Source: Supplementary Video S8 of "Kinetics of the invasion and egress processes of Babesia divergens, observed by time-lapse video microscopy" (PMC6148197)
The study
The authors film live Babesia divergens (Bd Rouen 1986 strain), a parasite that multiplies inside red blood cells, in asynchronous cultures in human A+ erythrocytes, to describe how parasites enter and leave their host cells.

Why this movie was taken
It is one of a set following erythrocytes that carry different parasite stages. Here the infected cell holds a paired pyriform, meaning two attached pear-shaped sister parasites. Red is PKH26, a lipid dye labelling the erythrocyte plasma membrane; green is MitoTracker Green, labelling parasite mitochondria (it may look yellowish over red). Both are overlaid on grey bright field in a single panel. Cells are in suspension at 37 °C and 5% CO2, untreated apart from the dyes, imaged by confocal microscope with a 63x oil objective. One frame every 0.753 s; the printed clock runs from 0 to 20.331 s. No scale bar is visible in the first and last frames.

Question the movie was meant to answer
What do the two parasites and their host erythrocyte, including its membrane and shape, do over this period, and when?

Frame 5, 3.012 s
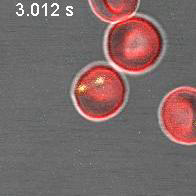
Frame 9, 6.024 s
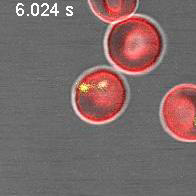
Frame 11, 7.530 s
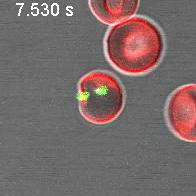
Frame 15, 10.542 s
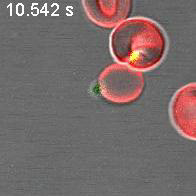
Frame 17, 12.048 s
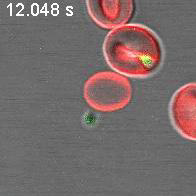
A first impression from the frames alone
The second sister crosses the opened host and leaves elsewhere, rather than following the first through its hole. Frames: the outer parasite notches the rim at 6.777 s and is out by 8.283 s. Its sister is then still inside, moves away from that exit, reaches the rim at 9.036 s and is outside by 9.789 s, roughly 110° round the rim. Inference: each parasite may make its own exit, or the first opening may close or be too small to reuse. Outflow of contents through a single hole should tend to carry the remaining parasite toward that hole, so movement away from it favours motility or a second leak. The second site also faces the nearest erythrocyte, although one case can't show targeting.

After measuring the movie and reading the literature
Two sister parasites leave by different exits
Two sister Babesia parasites leave the same red blood cell about 1.5 seconds apart at points roughly 110 to 120 degrees apart on its rim; the source paper already reports and pictures this for this very movie.

Not tested first: there is no actin inhibitor, no volumetric view and no marked hole here. How the second parasite breaches the membrane is inferred.

Seen: two sister Babesia divergens parasites share one red blood cell. The first notches the left rim at 6.8 s and is outside, tethered there, at 8.3 s. Its sister is then a little above the host's centre. It is nearly invisible at 9.0 s and outside at 9.8 s, touching the neighbour. The exits are 109° apart by the first parasite's position at 9.8 s and about 120° by its position at 8.3 s. The observation holds, but 'crosses' overstates a path that starts near the middle.

The host rounds and shrinks around the first exit. Its bright-field absorption fades from 8.3 to 11.3 s while the neighbour hardly changes. Contents leave as the sister leaves, so this movie cannot exclude flow. The membrane-dye rim does not decide it either: it is bright at the second exit, but it dims at the first exit no more than at a place where nothing left.

Motility has support elsewhere. In S3 the retained sister keeps changing place in a host whose density has stopped changing. Published work shows that cytochalasin D leaves B. divergens able to permeabilise its host but not to escape.

Separate, widely spaced exits by the two sisters of a pair are seen in 2 of 6 movies: this one and S6, 117° apart. They are not a rule. In S7 parasites are at the same neck at two times, in S13 both are together at one place, in S3 one sister never leaves, and S4 cannot be scored. Sisters joined at posterior ends with apical ends apart would be expected to diverge, and random points reach 110° a third of the time. Targeting of the neighbour is untested.

The source paper states the finding. Its Results cite this movie for exit 'from opposite sides' and say that different parasites select different parts of the membrane; Figure 4c prints these frames with both exits marked. What is left as new is the measured angle and the density timing. Whether a first opening closes to a sister remains a minority reading: S3 and S8 are compatible, S7 speaks against generality. I score the finding as already in the source paper, with low interest.

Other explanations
(1) One extended tear, or an opening off the focal plane, used by both: about 15%. For: single plane; faint sister in frame 13; the rim test cannot see a hole anywhere. Against: rim dye is strong (about 140) at the second exit in frame 14. (2) Outflow, or host recoil, carries the sister out by a second leak: about 10%. For: contents fade as it leaves; host centre shifts about 6.5 px right between frames 12 and 14. Against: no jet is seen; the sister then deeply deforms its neighbour in frames 15-18 (a check for 15-16; supplied frames for 17-18); S3 movement at flat density. (3) Host rotation turns one exit into two apparent ones: about 5%. Against: the first parasite stays at 170-180° while the second is out at 61°; detachment of the first from its hole is not excluded. (4) Attraction to the neighbour: untested. The exit faces the neighbour in S8; in S6 only one of two exits is on the neighbour's side. Two random points are at least 110° apart with probability about 0.33 on a sphere and 0.39 on a circle (arithmetic), so the angle itself needs no special cause.

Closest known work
Nearest: the source, PMC6148197 (opened), same movie and same conclusion; new here is only the angle and the density timing. PMC12872469 (passages opened) and its preprint PMC10002801 (passages opened): B. divergens deforms the host, the host rounds as it is permeabilised, parasites escape about 1 s later, and cytochalasin D blocks escape but not permeabilisation; the passages read do not give sister exit positions. PMC3323635 (passages opened): B. bovis merozoites glide by an actin-driven motor at 1.2 µm/s and 1 µM cytochalasin D prevents egress and even obstructs host rupture, which differs from B. divergens; separate exits not mentioned in the passages read.

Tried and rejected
Blob tracking lost the sister in frame 13 at the first threshold; lower threshold and sector means recovered a faint signal. Segmentation failed in frame 15, S13 and S3 at first; a ring fit replaced it. 'The host had emptied before the sister moved' was rejected by the bright-field trace. The rim-gap test was inconclusive: dips occur where nothing left, so my earlier statement that the rim is continuous is withdrawn. Neighbour targeting: untestable from so few cases. S4 stays unscorable after a closer look. S9 was not opened (limit of five).

